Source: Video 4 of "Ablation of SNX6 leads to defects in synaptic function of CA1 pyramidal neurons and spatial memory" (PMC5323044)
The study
The authors examine what SNX6, a sorting nexin already known as a cargo adaptor for the dynein-dynactin motor, does in mouse central neurons, and how the postsynaptic scaffold proteins Homer1b and Homer1c are distributed in dendrites.

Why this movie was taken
It is a live-imaging test with the Homer1b isoform, alongside similar movies with Homer1c. Cultured mouse hippocampal neurons (no knockout is stated for this movie) were co-transfected with mEmerald-Homer1b (green) and mCherry-SNX6 (red) and imaged by TIR fluorescence microscopy at 37°C. The field is a stretch of one distal dendrite. Three panels show the same field: left, merge (overlap yellow to orange); middle, mEmerald-Homer1b; right, mCherry-SNX6. White arrowheads, added by the authors, sit at the same three places in each panel. The printed clock runs from 0 to 68 sec over 102 frames; the caption states 2 frames/s, which does not quite match the clock. Scale bar 2 µm.

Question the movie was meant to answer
How do the Homer1b and SNX6 signals in the dendrite behave over time, and how do the two relate to each other?

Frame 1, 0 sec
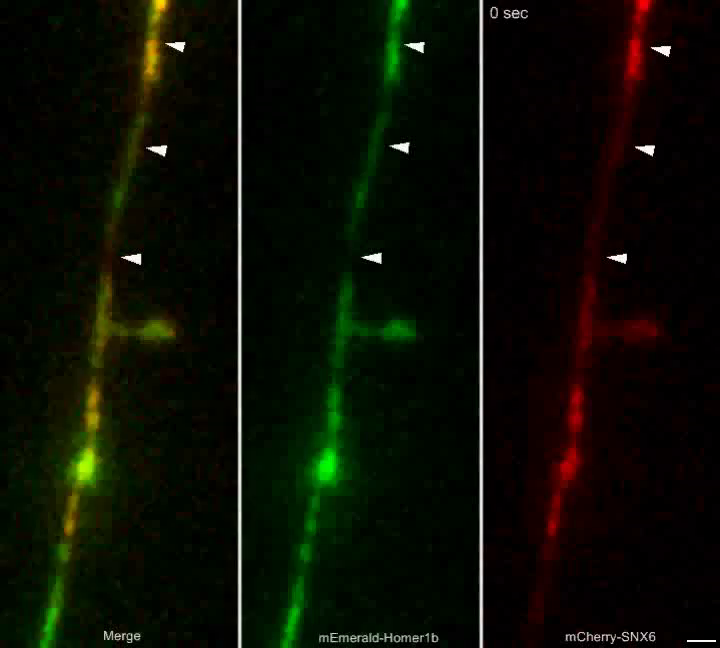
This dendrite has to keep its synapses supplied with scaffold proteins, and the movie asks whether one of them, Homer1b, shares moving carriers with SNX6. From other work, scaffold proteins can come from the soma or be made locally in dendrites (PMC8639352), so a carrier could be bringing Homer1b in or moving it between sites. Homer1b forms tetramers through its coiled coil and links Shank, group I mGluRs and IP3 receptors in the postsynaptic density. SNX6 is a SNX-BAR protein that binds curved endosomal membrane and associates with p150Glued of dynactin, the activator of dynein (PMC2714578). Dendritic microtubules are of mixed polarity, so a dynein cargo could in principle travel either way (PMC10035078).

At the start, both proteins occupy the whole shaft, but unevenly. Homer1b is most concentrated in one large cluster on the shaft, possibly a synapse there or a spine seen end-on, and it also fills the bulbous head of a side protrusion that looks like a spine. SNX6 is present at both sites but relatively weaker. It is brightest where the shaft enters the field above the first arrowhead, and next in a separate shaft patch just past that arrowhead; Homer1b is enriched at both. At the far end beyond the large cluster, Homer1b stays bright while SNX6 is faint. Around the other two arrowheads both are dim, so a passing carrier should show up well.

Overlap in one frame cannot establish association; joint movement would be stronger evidence. TIRF also dims parts of the dendrite lying farther from the coverslip.

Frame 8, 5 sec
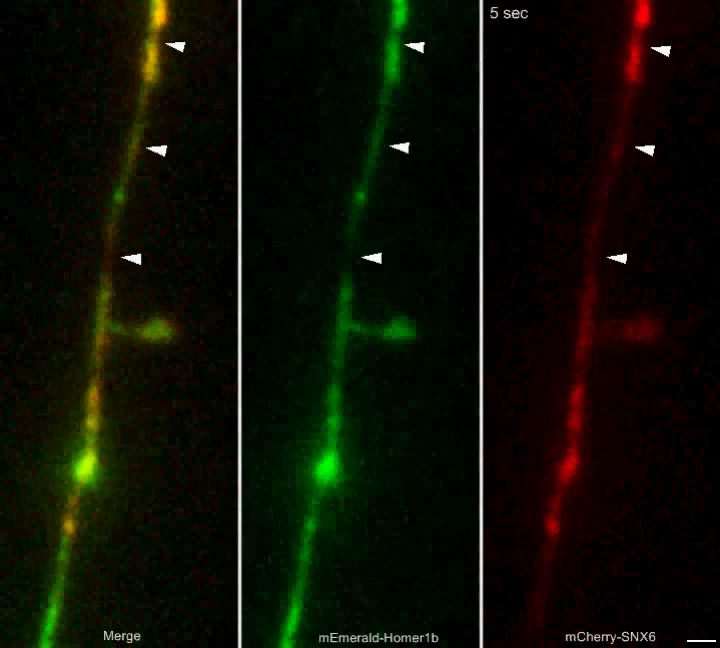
A structure carrying both proteins moves into the field toward the first arrowhead, the first sign of joint movement. The SNX6-bright patch at the field's edge holds until 2 sec. By 4 sec its leading edge has advanced about 1 µm along the shaft, Homer1b has advanced about as far, and both then stay there at 5 sec. Probably an endosome with Homer1b aboard has been moved a short way, though part of it may still lie outside the field. The Homer1b and SNX6 patch just past the first arrowhead does not move, so it is a separate, fixed accumulation.

Beyond the large cluster, SNX6 is brightest near the cluster at 2 to 3 sec, then 1.5 to 2 µm farther along by 5 sec, and extra Homer1b shifts the same way at the same time. This may be a second shared carrier, but the signals are weak and endosomes gathering along the shaft could look similar.

The large cluster and the spine-like head hold their positions, as expected of scaffold anchored in a postsynaptic density, though five seconds is too short to measure turnover. Between the second and third arrowheads, a small Homer1b punctum present from the start has no matching SNX6 spot, so some Homer1b assemblies carry little or no detectable SNX6. No distinct carrier has passed the two lower arrowheads.

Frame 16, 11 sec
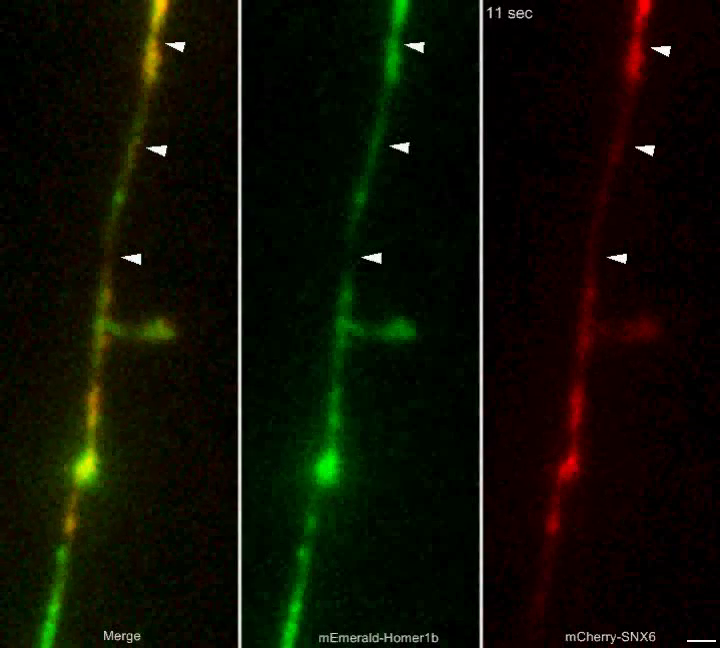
The structure carrying both proteins near the field's edge now reverses, and SNX6 and Homer1b go together. It holds about 1 µm inside the field until 8 sec, withdraws to the edge by 9 sec, then starts back in at 11 sec. Two joint direction changes within a few seconds favour one carrier over chance overlap, although the edge of the field cuts it off when it withdraws. Opposing motors, or microtubules of opposite polarity, could produce this; neither is shown. The patch just past the first arrowhead stays where it is throughout.

Beyond the large cluster, the compact SNX6 spot stays at one site for these six seconds, which fits an endosome that has paused or is tethered. Some Homer1b remains with it. Just farther along, a Homer1b punctum that was already there at the start becomes slightly brighter, with no comparable SNX6 spot, so it looks like a fixed Homer1b assembly rather than one that has arrived.

The Homer1b punctum between the second and third arrowheads also stays put, so being SNX6-poor may go with being immobile. The large cluster remains anchored, and no distinct carrier crosses the lower two arrowheads.

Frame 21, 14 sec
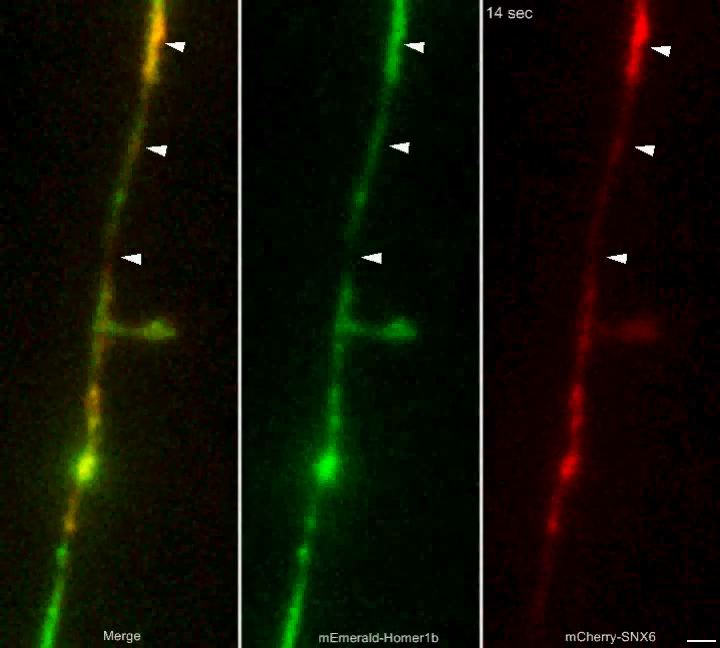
The shared carrier re-enters and moves toward the first arrowhead, with SNX6 and Homer1b advancing together. From the edge of the field at 11 sec, its centre moves about 1.2 µm along the shaft by 14 sec in both proteins, and its leading end comes close to the arrowhead. This is a second entry after the withdrawal at 9 sec, so the carrier is moving back and forth with a net gain. A speed of roughly 0.5 µm/s fits slow or interrupted motor transport, but a membrane pulled against a restraint could move similarly.

The SNX6 and Homer1b patch just past the arrowhead keeps its position and brightness while the carrier approaches, so the two are separate structures. Beyond the large cluster, the paused SNX6 spot and the Homer1b punctum stay put and separate. The punctum becomes brighter by 13 sec without a matching SNX6 rise, possibly by gaining Homer1b locally. No carrier has reached the second arrowhead.

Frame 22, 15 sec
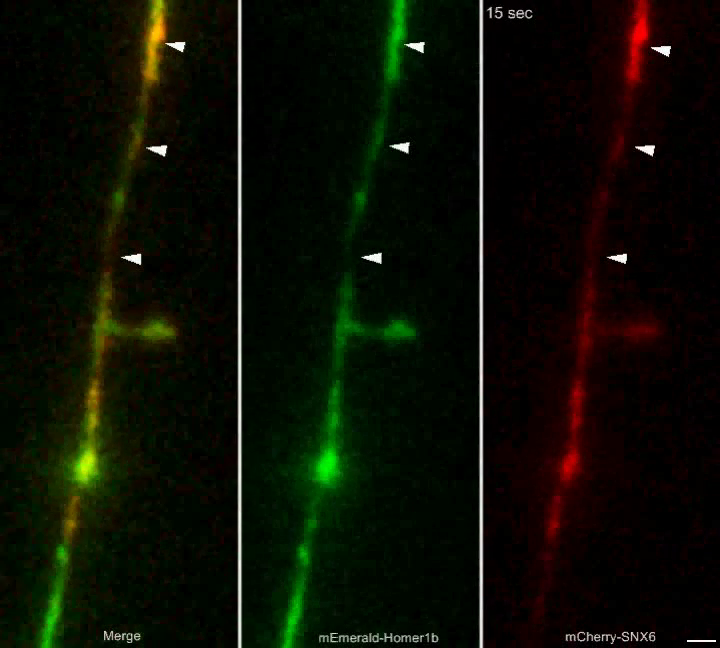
The shared carrier slows just short of the first arrowhead after its advance. SNX6 and Homer1b shift little between 14 and 15 sec and remain together, so the carrier has paused or met resistance; one second cannot tell a motor pause from tethering.

Beyond the large cluster, the SNX6 spot looks dimmer and more streak-like, and faint SNX6 appears close to the Homer1b punctum farther along. An endosome extending a tubule would fit a SNX-BAR protein, but the whole compressed image is refreshed at this moment, so I would not read remodelling from this frame alone. Homer1b at the punctum stays bright and in place.

At the second arrowhead SNX6 is perhaps slightly stronger, with only diffuse Homer1b, too little to call an arrival. The large cluster and the spine-like head remain in place.

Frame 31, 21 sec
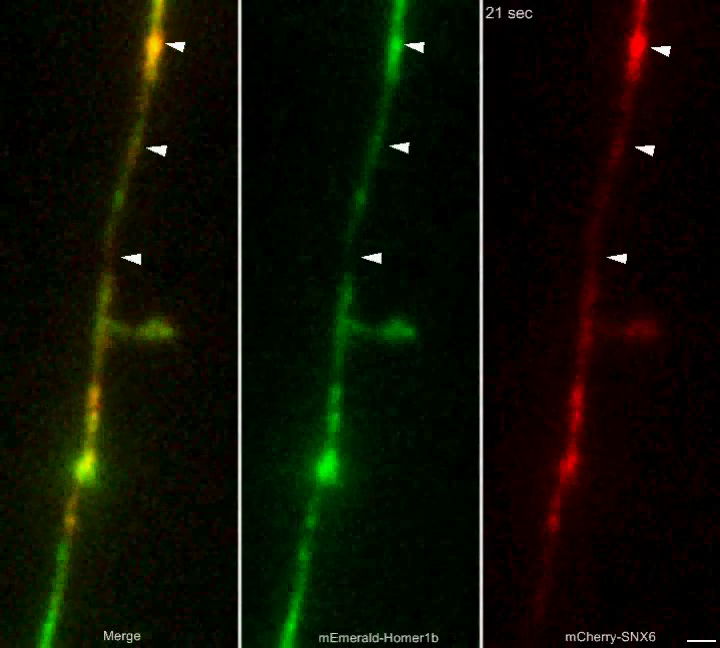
The shared carrier creeps on to the first arrowhead, SNX6 and Homer1b together. Their common centre moves only about 0.2 to 0.4 µm between 15 and 20 sec. By 21 sec both proteins peak close to the arrowhead and begin to merge with the fixed patch just past it. Because the signal can be followed without a break from the field's edge, one carrier is now likelier than separate endosomes that happen to cluster. Its advance of about 0.1 µm/s is much slower than its entry, which fits brief motor steps against resistance or a crowded shaft; neither is shown.

Beyond the large cluster, SNX6 is compact again by 17 sec with a small Homer1b spot on it, so no endosome has left. The Homer1b punctum farther along, which had brightened at 13 sec, falls back to about its earlier level by 20 sec. That could be a passing local gain of Homer1b, or a change in its depth in the TIRF field. No carrier has reached the lower two arrowheads.

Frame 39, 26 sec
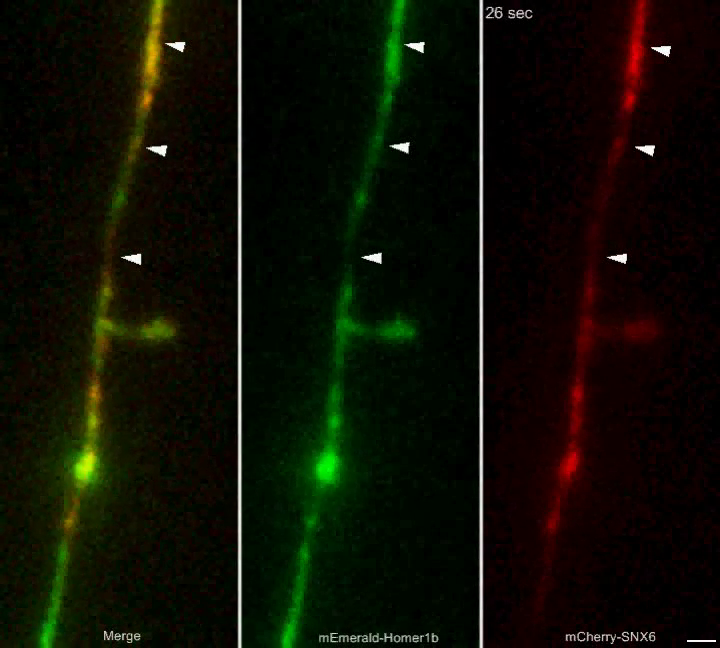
The dendrite's shared carrier crosses the fixed patch at the first arrowhead and breaks out on the far side, with Homer1b aboard. Both proteins move about 1 µm past the arrowhead by 23 sec, through the patch. By 26 sec a discrete SNX6 spot lies roughly 3.4 µm beyond the arrowhead, with a weaker Homer1b peak at the same place. The patch left behind returns to about the brightness it had before the carrier came. The carrier therefore seems to have passed through as a whole rather than budded from it, though a small exchange of protein would not be seen.

The last advance, about 1.5 to 2 µm in a second, fits microtubule transport. It does not show that dynein drives it, since neither microtubule polarity nor the soma's direction is visible.

The faint SNX6 at the second arrowhead becomes more distinct from 24 sec without a clear Homer1b partner, so SNX6 membranes may differ in cargo. The Homer1b punctum beyond that arrowhead remains fixed.

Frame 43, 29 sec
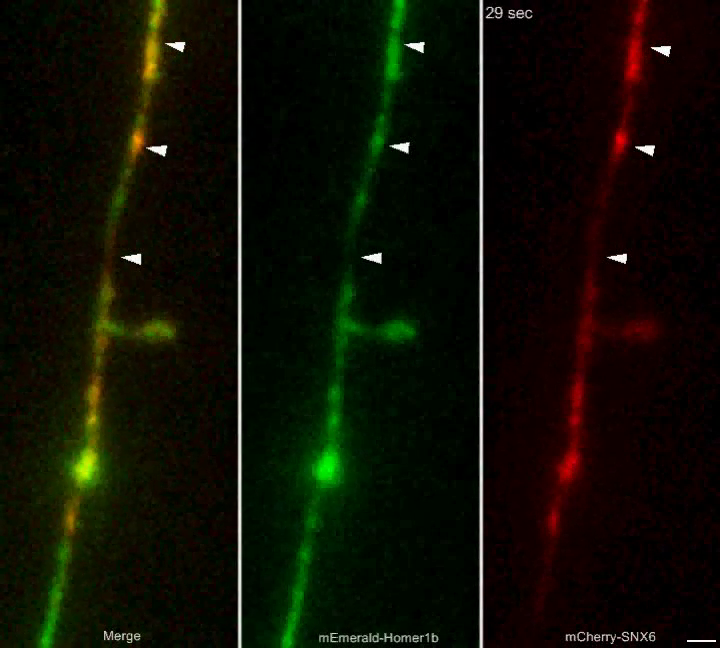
The carrier that left the first arrowhead has now run on to the second, bringing SNX6 and Homer1b to a site where Homer1b had been only diffuse. SNX6 covers nearly 3 µm in about 3 sec, but unevenly: it advances about 1 µm by 27 sec, pauses to 28 sec, then gathers into a compact bright spot at the arrowhead by 29 sec. A weaker Homer1b peak keeps pace at every step, within about 0.2 µm of SNX6, even through the pause. This is the strongest evidence so far that the two travel together.

The roughly 1 µm/s average and the stop-and-go motion fit motor transport, though they do not identify dynein. The faint SNX6 membrane already at the arrowhead may have met or fused with the arrival, so part of the brightening could be local merging. Beyond it, the Homer1b punctum stays in place, and nothing distinct has reached the third arrowhead.

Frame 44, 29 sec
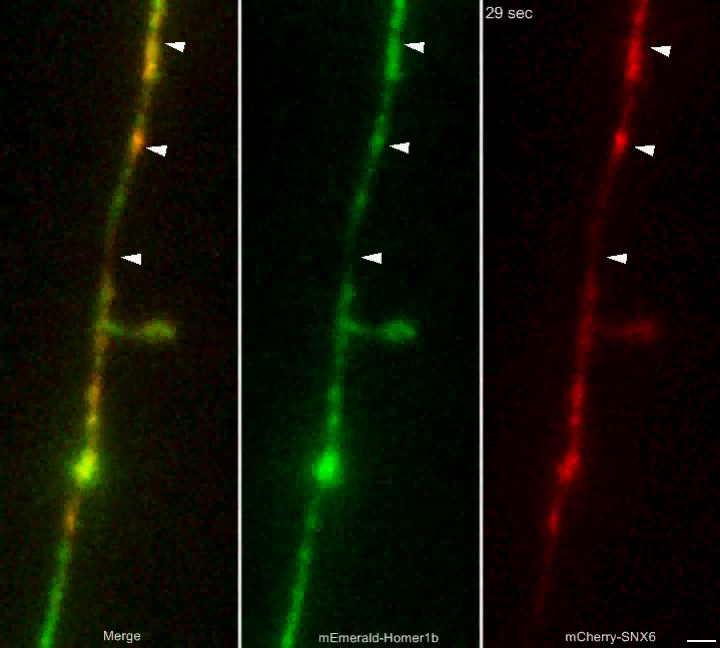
The carrier's state cannot be updated here: this frame repeats the image already described at 29 sec. The compact SNX6 spot at the second arrowhead, with its weaker Homer1b peak, is the same view rather than a later one, so it says nothing about whether the carrier has stopped. A motor pause, docking or tethering to membrane already there all remain possible. The useful test is still to come: if the spot leaves again, Homer1b should go with it.

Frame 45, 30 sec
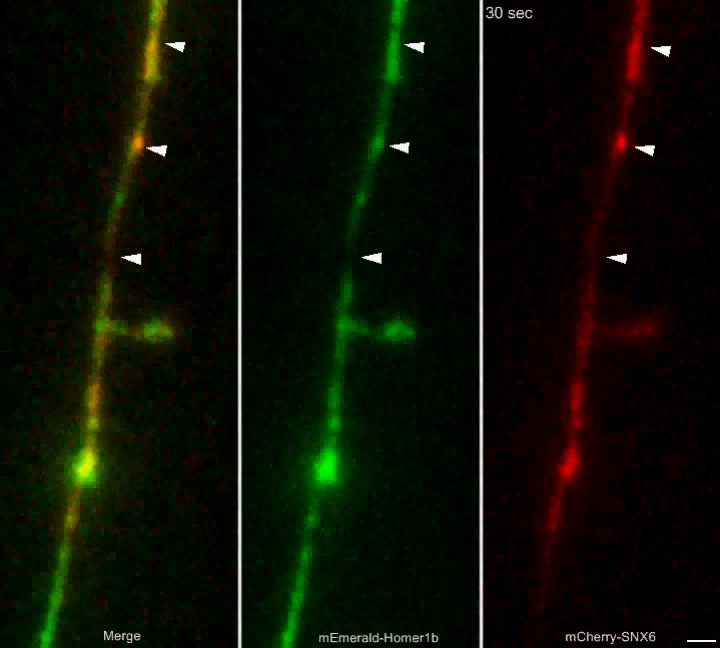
The SNX6 carrier stays at the second arrowhead, still compact and bright with the weaker Homer1b peak on it; both shift onward together by no more than about 0.2 µm. It has moved over 1 µm in a second during its run, so it has now slowed sharply or been held, though a second is still short enough for an ordinary motor pause. Nothing distinct has moved toward the third arrowhead, and the SNX6-poor Homer1b punctum between the two remains fixed.

Beyond the large cluster, the compact SNX6 spot looks dimmer and more drawn out while Homer1b there does not fade. This could be an endosome elongating, but it coincides with a refresh of the compressed image, as did the similar change at 15 sec, so the evidence for remodelling is weak. The large Homer1b cluster and the spine-like head hold their places.

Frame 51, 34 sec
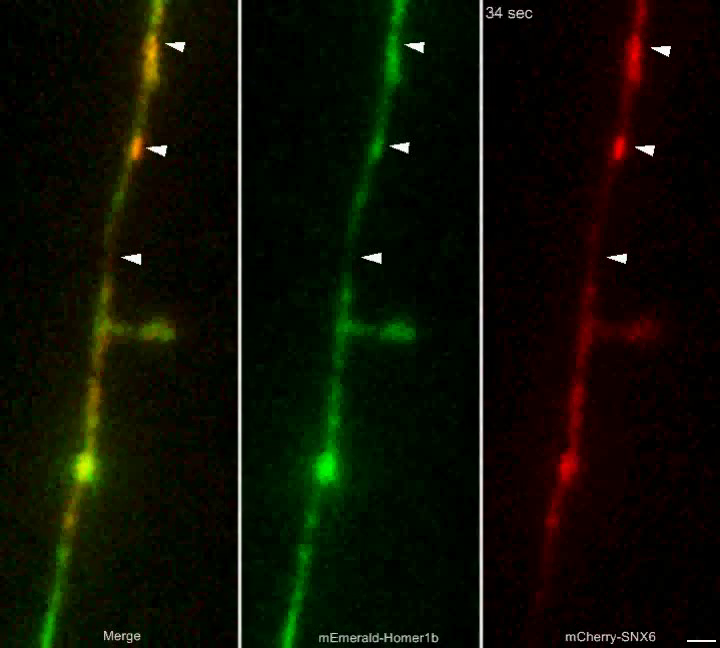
The SNX6 carrier is still held at the second arrowhead, and its dwell of about 5 sec now looks more like tethering or a stall than a brief pause between steps. It is not immobile: between 30 and 34 sec SNX6 creeps steadily about 0.4 µm onward, and the weaker Homer1b peak moves about as far in the same direction, while the large cluster stays put. This small joint shift adds to the case for a shared carrier. The creep is about ten times slower than the earlier run, so probably a motor is pulling against a restraint, or membranes gathered there are rearranging.

Beyond the large cluster, SNX6 is back at its usual site from 31 sec, arguing against a carrier having left. The SNX6-poor Homer1b punctum between the lower two arrowheads dims by about a quarter by 34 sec but remains in place, so it may have lost some Homer1b or moved slightly deeper in the TIRF field. No distinct carrier reaches the third arrowhead.

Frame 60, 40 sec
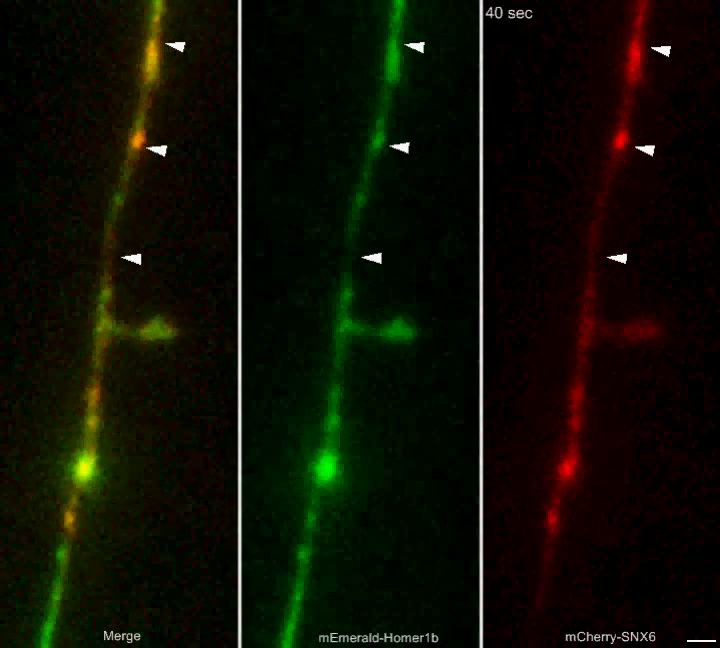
The SNX6 carrier at the second arrowhead now slips backward, and Homer1b goes with it. It first steps about 0.3 µm onward by 35 sec and holds there until 39 sec, having regathered into a compact spot. Within the next second, SNX6 jumps about 0.9 µm toward the first arrowhead and the weaker Homer1b peak shifts by nearly as much, while the large cluster stays put. This joint reversal strengthens the case for a shared carrier. The carrier may have switched between opposing motors or between microtubules of opposite polarity, or a tethered membrane may have recoiled; one short step cannot tell which.

The SNX6-poor Homer1b punctum between the lower two arrowheads stays visible at its site throughout, so its dimming was not disassembly. Beyond the large cluster, SNX6 brightens sharply at 40 sec with almost no Homer1b change, so SNX6 there varies without Homer1b following. No distinct carrier reaches the third arrowhead.

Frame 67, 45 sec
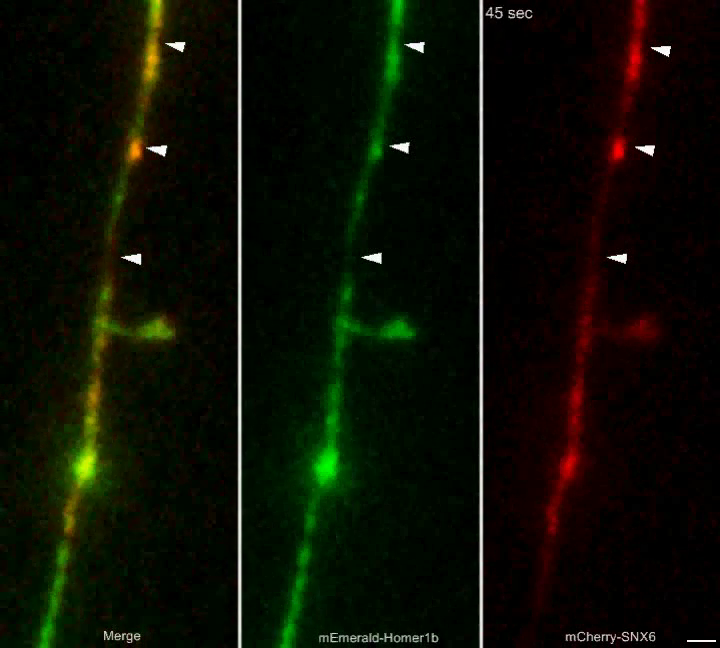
The SNX6 carrier reverses again and creeps back to the second arrowhead, undoing most of the slip seen at 40 sec, and Homer1b returns with it. The spot moves in small steps at 41 to 44 sec and settles at the arrowhead by 45 sec, having moved roughly 0.7 µm in 5 sec. The weaker Homer1b peak shifts by about the same amount while the large cluster stays put. A second joint reversal near the second arrowhead adds to the evidence for a shared carrier. A slow return after a fast slip, far below the earlier run speed, fits a deformable endosome worked by opposing motors or held by an elastic tether; neither is shown directly.

Beyond the large cluster, SNX6 is spread along the shaft from about 43 sec, while the Homer1b punctum farther along keeps its place. The SNX6-poor Homer1b punctum between the lower two arrowheads also stays put. The third arrowhead still receives no distinct carrier.

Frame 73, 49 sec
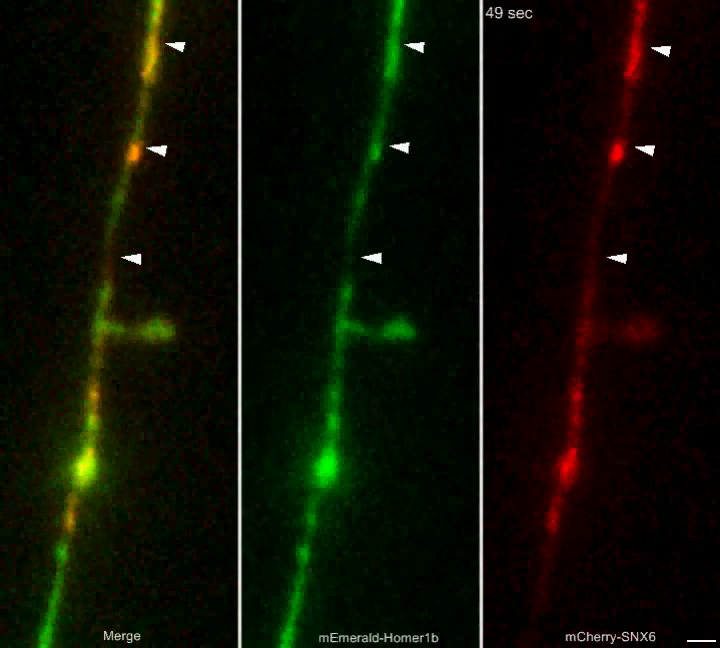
The SNX6 carrier at the second arrowhead keeps shuttling over a fraction of a micron, and Homer1b follows it through another small cycle. At 46 sec SNX6 slips about 0.4 µm toward the first arrowhead. It then returns and by 48 to 49 sec sits slightly past where it began, while the weaker Homer1b peak shifts similarly. These steps are small, but they exceed the scatter of the fixed Homer1b cluster, so they add to the case for a shared carrier. Some 20 sec of confinement fits an endosome held by a tether or by opposing motors better than an ordinary pause.

Beyond the large cluster, SNX6 stays spread along the shaft rather than gathering into one spot, and the SNX6-poor Homer1b punctum farther along brightens at its old site by 49 sec. Several structures near the cluster sharpen at once then, so a slight focus change may contribute. The third arrowhead still receives no distinct carrier.

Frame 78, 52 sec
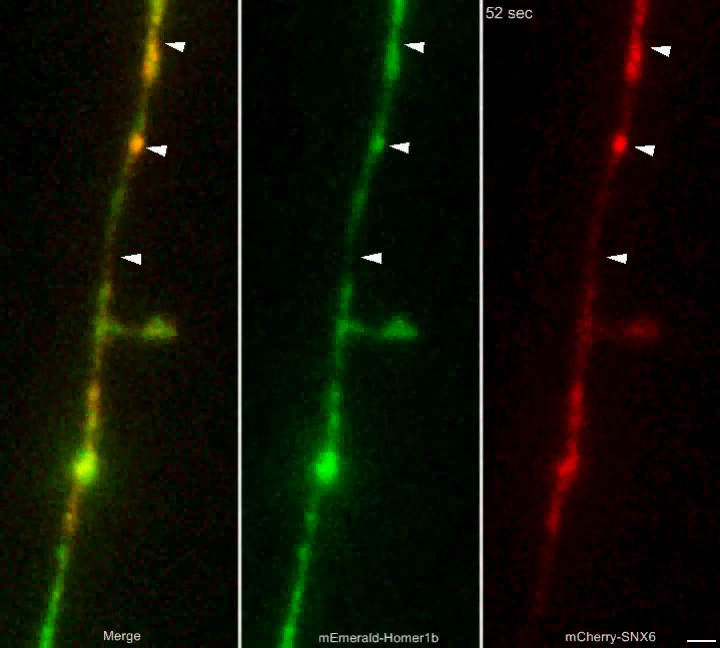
The SNX6 carrier at the second arrowhead slips back toward the first again, and Homer1b moves with it. The carrier drifts only slightly until 51 sec, then covers about 0.5 µm between 51 and 52 sec, staying compact, for a total of roughly 0.65 µm since 49 sec. The Homer1b peak ends at the same place, while the large cluster does not move. This resembles the larger abrupt reversal at 40 sec and adds further support for a shared carrier. Sudden steps in this direction fit release of a strained tether or brief wins by an opposing motor; neither is shown, and the motor remains unidentified.

Beyond the large cluster, SNX6 remains spread along the shaft. The spine-like head keeps its Homer1b, and the third arrowhead still receives no distinct carrier.

